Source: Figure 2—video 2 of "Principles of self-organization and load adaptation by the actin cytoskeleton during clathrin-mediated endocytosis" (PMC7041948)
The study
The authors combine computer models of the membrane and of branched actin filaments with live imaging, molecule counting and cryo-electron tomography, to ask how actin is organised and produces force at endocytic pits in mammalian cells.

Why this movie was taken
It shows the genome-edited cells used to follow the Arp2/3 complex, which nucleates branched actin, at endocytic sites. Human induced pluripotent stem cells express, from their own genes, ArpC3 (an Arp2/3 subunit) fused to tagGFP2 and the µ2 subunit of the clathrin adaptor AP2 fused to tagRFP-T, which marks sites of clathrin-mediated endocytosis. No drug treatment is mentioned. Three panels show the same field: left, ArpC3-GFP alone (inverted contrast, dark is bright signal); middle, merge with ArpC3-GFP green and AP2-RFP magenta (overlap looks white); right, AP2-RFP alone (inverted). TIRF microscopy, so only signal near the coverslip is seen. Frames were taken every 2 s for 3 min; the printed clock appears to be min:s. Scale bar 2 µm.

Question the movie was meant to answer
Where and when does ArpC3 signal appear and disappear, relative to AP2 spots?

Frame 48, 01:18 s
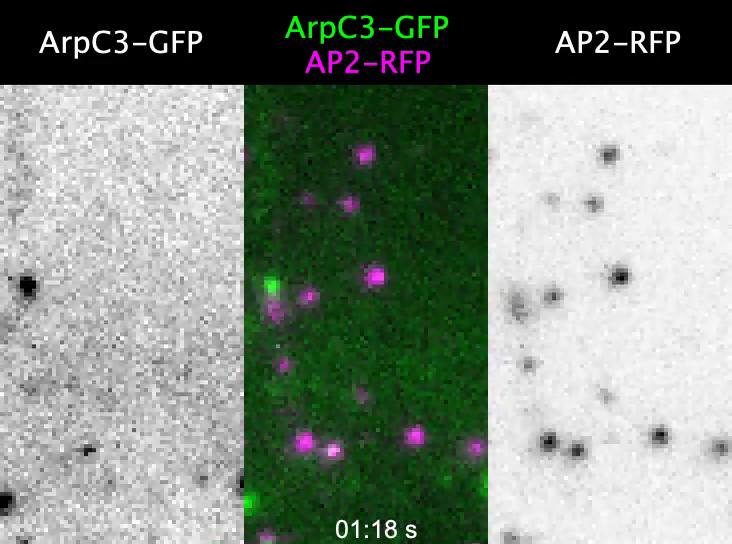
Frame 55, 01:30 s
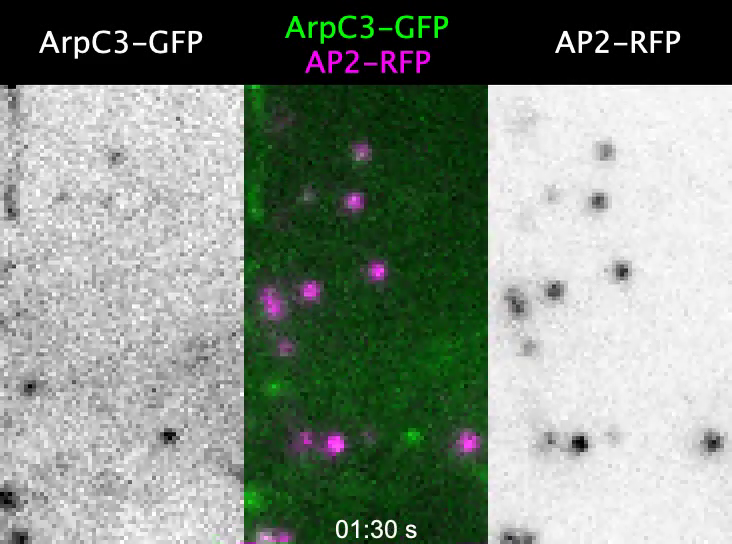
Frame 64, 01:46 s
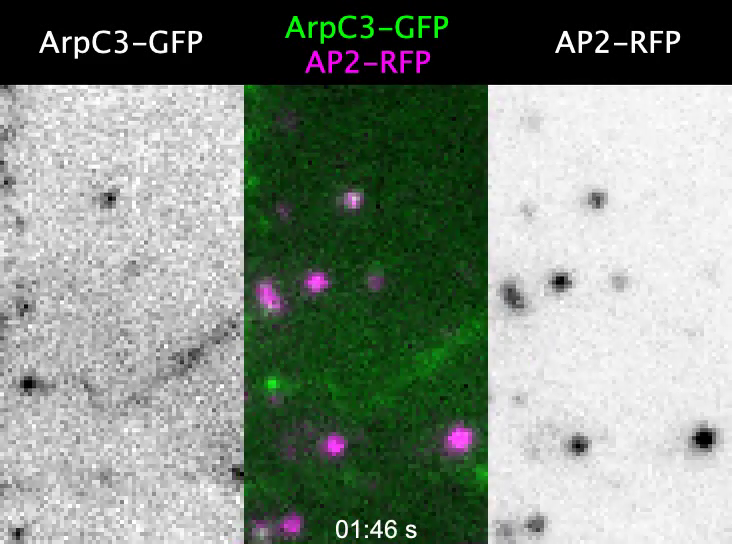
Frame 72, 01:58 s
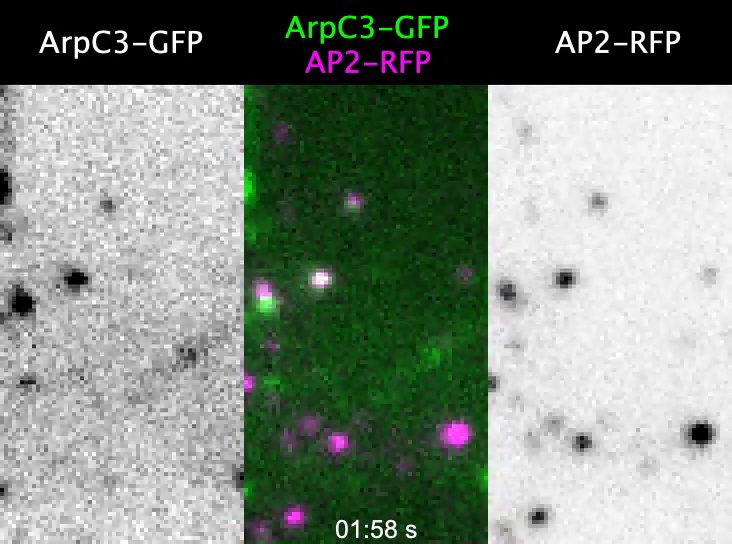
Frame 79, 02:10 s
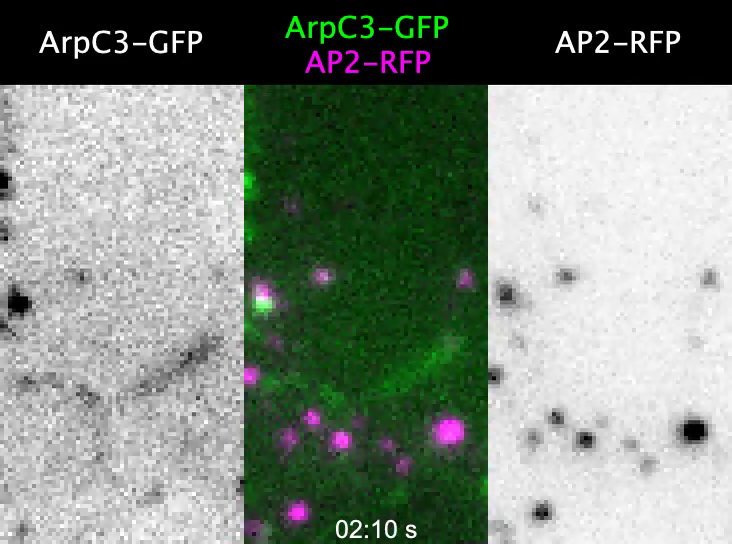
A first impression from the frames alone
Coats in the lower half converge towards the Arp2/3 band while upper coats barely move. Seen: from about 1:32 to 3:00 the richest coat moves steadily left and up by roughly 1.2 µm (about 10-15 nm/s by eye against the scale bar). The bottom-left coat moves up at a similar pace, the lower left-edge coat moves right and up, and the right coat of the lower pair moves up and slightly right. The gap between that coat and the richest coat shrinks by about a third. Coats in the upper half shift little, so uniform stage drift cannot explain this. Inference: the ventral cortex or membrane is contracting or flowing locally, carrying the coats with it. The notes treat coats as fixed sites, so site reuse and neighbour relations need a moving frame of reference.

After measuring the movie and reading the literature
Endocytic coats glide even without visible Arp2/3
In this one field, the named clathrin-adaptor spots glide 0.4 to 1.4 micrometres along the cell's underside, often with no detectable Arp2/3 on them, but upper spots move as fast as lower ones and the apparent bunching rests largely on one bright spot.

Endocytic coats are often treated as fixed points on the cell's underside. In this field they are not. I tracked AP2 spots over 91 unique frames. All four coats named by the first reader move as described: the richest travels 1.4 µm left and up in 124 s, and its distance to the right coat of the lower pair falls from 3.72 to 2.36 µm between 92 and 176 s.

Whether coats as a group converge is less certain. With all 25 tracks of 92-180 s, the field shrinks at 2.2e-3 per second (two-sided p = 0.006), which synthetic drift does not mimic. Without the richest coat this becomes 1.4e-3 (p = 0.08), and over the whole movie 0.9e-3 (p = 0.15). The axis of shortening changes between halves of the movie, neighbours do not move alike once the mean is removed, and a smooth field predicts only 16% of held-out velocity power. A bunching trend exists, but one spot carries much of it.

Three parts of the first reading fail. Upper coats move as fast as lower ones (7.8 vs 8.3 nm/s). Motion was under way well before 1:32. The Arp2/3 band is no focus: coats approach it from below (6 of 7) but not from above (5 of 14), and they did so from below before it was strong.

The firmest result is that gliding does not need visible Arp2/3 on the coat: 24 of 26 tracks have mean velocities above 5 nm/s in ArpC3-quiet periods. Arp2/3 may still steer coats. Of nine tracks seen in both states, four changed direction and six were faster when ArpC3 was present; windows are few and faint ArpC3 cannot be excluded.

The cause is untested. Surface or cortex movement carrying the coats is my best explanation (about 0.45), but independent directed motion plus a shared drift is close behind (0.35). There are no fiducials, no myosin, F-actin or membrane marker, and no second movie of these cells. The nanocage movie, a different probe, shows no convergence.

The paper's passages, Figures 2 and 6 and their supplements do not analyse coat movement. The nearest work, PMC9217951, measured lateral movement of ARPC3-positive and negative sites singly, crediting asymmetric actin for directionality. What remains new is small: a caution, from one crop, that movement of the surrounding surface should be measured before such motion is credited to actin at the site.

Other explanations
1. Coat-specific directed motion plus shared drift, with apparent convergence from few tracks, mainly track 19 (0.35). For: p = 0.08-0.15 without it, no neighbour correlation; variance after translation is 72 versus about 13 (nm/s)^2 for a pure contraction of the fitted size. Against: the sign stays negative in every jackknife.
2. Stage drift as whole explanation (0.05): coats move in opposing directions and pairs shorten, which is not rigid; the band stays put. As a contributor it is not excluded.
3. Lateral propulsion by Arp2/3 at each coat (0.10). Against: quiet coats glide (24 of 26 tracks). For some role: of 9 tracks seen in both states, 4 changed direction (cosine < 0) and 6 were faster in ArpC3-positive windows, 3 slower (medians 8.0 quiet, 8.8 positive). Windows overlap and are few; sub-threshold ArpC3 is not excluded.
4. Free diffusion (0.05): against, MSD exponent median 1.4, but 3 of 19 tracks are below 1.
Edge retraction or pulling by a neighbouring cell is one possible driver within the best explanation; cell outlines are outside the crop.

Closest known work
Nearest: PMC9217951 (opened passages), triple-edited iPSCs with AP2, DNM2 and ARPC3. It measured lateral motion of single CME sites (840 ARPC3-negative, 1,385 positive): positive ones move slower but more directionally, read as actin pushing the coat. Same: directed lateral coat motion. Left as new here: gliding while ArpC3 is at background, and a weak net convergence; neither was found in the passages read. It already reports motion of ARPC3-negative sites, so movement without Arp2/3 is itself not new.
PMC12956820 (opened passages): iPSC coat displacement with and without Myo1E, single sites, no flow field in passages read.
PMC7877910 (opened passages): myosin II pulses reorganise ventral cortex; possible mechanism, no coats.
PMC10238861 (abstract only): PAR proteins advected by cortical flow in C. elegans.
PMC2731173, PMC9532848, PMC9576739, PMC5511353 (opened passages): no collective coat convergence found there.

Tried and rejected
Rigid translation plus rotation: leaves variance 70 of 89 over 92-180 s (affine 51). Still upper versus moving lower coats: rejected, equal speeds. Band as attractor: rejected. On-site Arp2/3 propulsion as the general cause: disfavoured, though direction changed with ArpC3 state in 4 of 9 tracks. Local velocity correlation as proof of flow: not found. Tracker bias: excluded by synthetic movies. My earlier statements that shortening is mostly across the field and that coats move equally when quiet were withdrawn. First tracker lost the large coat, replaced in a check. First nanocage analysis failed for memory, rerun in a check.

